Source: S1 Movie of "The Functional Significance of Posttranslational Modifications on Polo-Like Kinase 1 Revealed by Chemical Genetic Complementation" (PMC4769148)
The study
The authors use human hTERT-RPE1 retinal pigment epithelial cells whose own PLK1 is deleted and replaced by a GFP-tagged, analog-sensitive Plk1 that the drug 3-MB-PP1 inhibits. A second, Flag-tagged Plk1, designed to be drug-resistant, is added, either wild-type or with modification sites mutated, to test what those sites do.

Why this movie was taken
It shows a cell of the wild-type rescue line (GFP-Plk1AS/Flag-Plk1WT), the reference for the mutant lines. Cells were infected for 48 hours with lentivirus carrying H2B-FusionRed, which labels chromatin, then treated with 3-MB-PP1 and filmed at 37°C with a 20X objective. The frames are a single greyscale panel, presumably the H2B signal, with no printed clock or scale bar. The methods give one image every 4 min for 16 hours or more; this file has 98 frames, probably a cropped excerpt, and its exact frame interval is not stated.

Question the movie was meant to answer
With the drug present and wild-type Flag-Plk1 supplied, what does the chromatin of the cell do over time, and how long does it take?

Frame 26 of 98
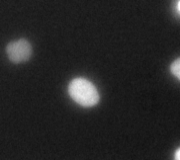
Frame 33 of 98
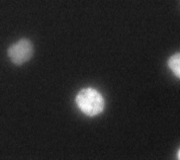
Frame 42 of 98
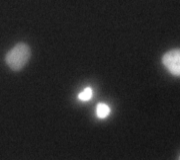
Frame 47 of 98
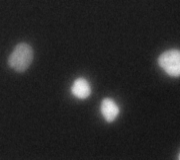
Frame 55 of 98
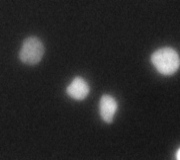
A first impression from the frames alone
Lopsided anaphase: one chromosome set stays near the old plate position while the other makes most of the displacement. Seen: judged by eye, the chromatin shifts about a quarter of the prophase nuclear width between frames 34 and 37, toward the side where the upper daughter will form, and it is still displaced at frame 39. By frame 42 the upper set lies close to the former plate. The lower set has travelled roughly six times as far, along the division axis. The midpoint between the sets has moved back past the prophase nuclear centre and then changes little through frame 47. The dim neighbour makes no matching back-and-forth move, so stage drift does not explain it. Established: metaphase spindles can sit off-centre or oscillate under cortical dynein pulling. Plk1 at spindle poles is reported to restrain cortical dynein, and off-centre spindles can be corrected in anaphase. Inference: the spindle was probably pushed or pulled to one side and recentred as it elongated, so spindle positioning is a Plk1 output the notes did not score. A whole-cell shift during rounding is the main alternative.

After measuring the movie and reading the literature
Lopsided anaphase is a slide added to separation
In the one dividing cell of this movie, the two chromosome sets look unequally displaced because the pair slides about 2.7 micrometres along the division axis while separating; the movie cannot show whether the spindle moved inside the cell or the cell itself moved.

Untested here: the cell edge and spindle poles are unmarked, there is one WT division (1 of 1), and no WT/mutant comparison is possible. Cause therefore cannot be settled.

The cell enters mitosis at frame 34, has a plate by frames 36-39, and shows two sets at frame 40. Fig 6A's WT row very probably shows this cell, giving 4 min per frame.

The chromatin shift before anaphase is real: 7 px over frames 34-37, about a fifth of the prophase nuclear width. More than half of it is across the later division axis; the clear axial excursion, about 7 px, runs from frame 35 to 39.

The claim that one set stays near the plate fails in frame-by-frame tracking. At frame 40 the upper set is already 6 px away and the lower 12. By frame 42 the upper has returned to 3 px while the lower has reached 20. The pair slides together while separating. The ratio is 1.5-1.9 at frame 40, 4.9-7.0 at frame 42 and 2.1-2.4 at frame 47, depending on reference. This partly meets the first reader's refutation, though the first frame is not fully symmetric.

Several measurements favour a real axial event. Corrected for the neighbour's small motion, the slide over frames 39-42 is 7.9 px along the axis and 0.5 px across. None of 27 interphase windows reaches 8 px. It begins at anaphase onset and then stops. Against specificity, 2 of 6 windows at mitotic entry exceed it, so this cell's chromatin can move that far in 12 min without anaphase. In S2, a Plk1Kin cell's metaphase plate moved up to 10 px in three frames, more than half its plate length, also without anaphase. That single cell was mutant and its motion one-way.

The single S2 anaphase is symmetric against one metaphase frame and lopsided against another, so it decides nothing but shows how strongly such ratios depend on the reference.

Two explanations stay nearly level: an off-centre spindle recentred in anaphase (about 45%) and whole-cell or shape movement (about 40%). Equal daughter nuclei fit both. The halo is unusable as a cell outline.

Plk1's restraint of cortical dynein is literature, not tested here. The paper scores no spindle position; Figures 2-6 were viewed. The nearest opened paper already describes metaphase plate wander and its link to division symmetry. What remains is one unexplained example, and its most striking number belongs to one frame.

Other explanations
A) Spindle off-centre, recentred in anaphase (about 45%). For: slide almost purely axial; starts at anaphase onset, then stops; midpoint stable afterwards; equal daughters. Against: no cortex or poles seen; 1 cell; part of the early shift is across the axis; equal daughters also fit B. 
B) Whole cell moved or changed shape (about 40%). For: the nucleus was already moving fast at entry (axial +3.6 and +5.1 px at f32-33; 2 of 6 entry windows exceed 8 px); long prior drift; in S2 a metaphase plate moved up to 7.8 px along its normal and 10.0 px net in three frames, 0.5-0.6 of its 16-px plate length, with no anaphase, against 0.3 of the 27-px plate here. Against: the S2 move is one-way, in a mutant cell, and could itself be spindle movement; in S1 interphase such moves are absent (0 of 27); the anaphase timing is a coincidence on this account. 
C) Stage drift: rejected. 
D) Saturation/segmentation: rejected. 
E) Unequal forces on the two sets: not needed, since the upper set moves back toward the plate in f40-42; not excluded, poles unmarked. 
F) Tilt or depth change: single plane, not excluded; equal area and signal argue against a large effect. 
G) Plk1-specific positioning: no comparison possible.

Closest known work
Nearest paper opened: PMC8349555 (passages read). It tracks the metaphase plate within the cell in mouse ES cells, finds extensive fluctuations and links them to division symmetry, and cites Kiyomitsu & Cheeseman 2013 for anaphase cortical NuMA keeping the HeLa spindle central. Same: plate wander before anaphase. Different: cell boundary and many cells there; here one RPE1 rescue cell without boundary. Left as new: only this one cell's unexplained example. 
PMC4177044 (Kiyomitsu & Cheeseman 2013, title on anaphase spindle positioning): tried, unavailable, known only through citation; probably closest to A. 
PMC3290711 (Kiyomitsu & Cheeseman 2012): tried, unavailable; cited for spindle-pole Plk1 restricting cortical dynein. 
PMC6240335 (passages read): Plk1 inhibition raises cortical NuMA/dynein and disturbs orientation; no such WT slide in passages read. 
PMC4536468 (passages read): plates off-centre within the spindle are corrected before anaphase; poles not visible here. 
PMC8047419 (passages read): NuMA/Plk1 review. 
PMC1853238 (abstract only): Plk1 and anaphase B.

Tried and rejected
Stage drift by neighbours: rejected. Threshold dependence: small. Choice of plate frame and axis: changes the f42 ratio from 4.9 to 7.0, not the pattern. H2B halo as cell outline: no edge seen, but there was no known outline to validate the method, so it counts as unusable rather than as evidence. Repeated frames: none. S2 anaphase as mutant control: one event, two frames, reference-dependent, unusable. My earlier statement that the slide was ordinary for this cell was too broad: it is exceeded only around mitotic entry.

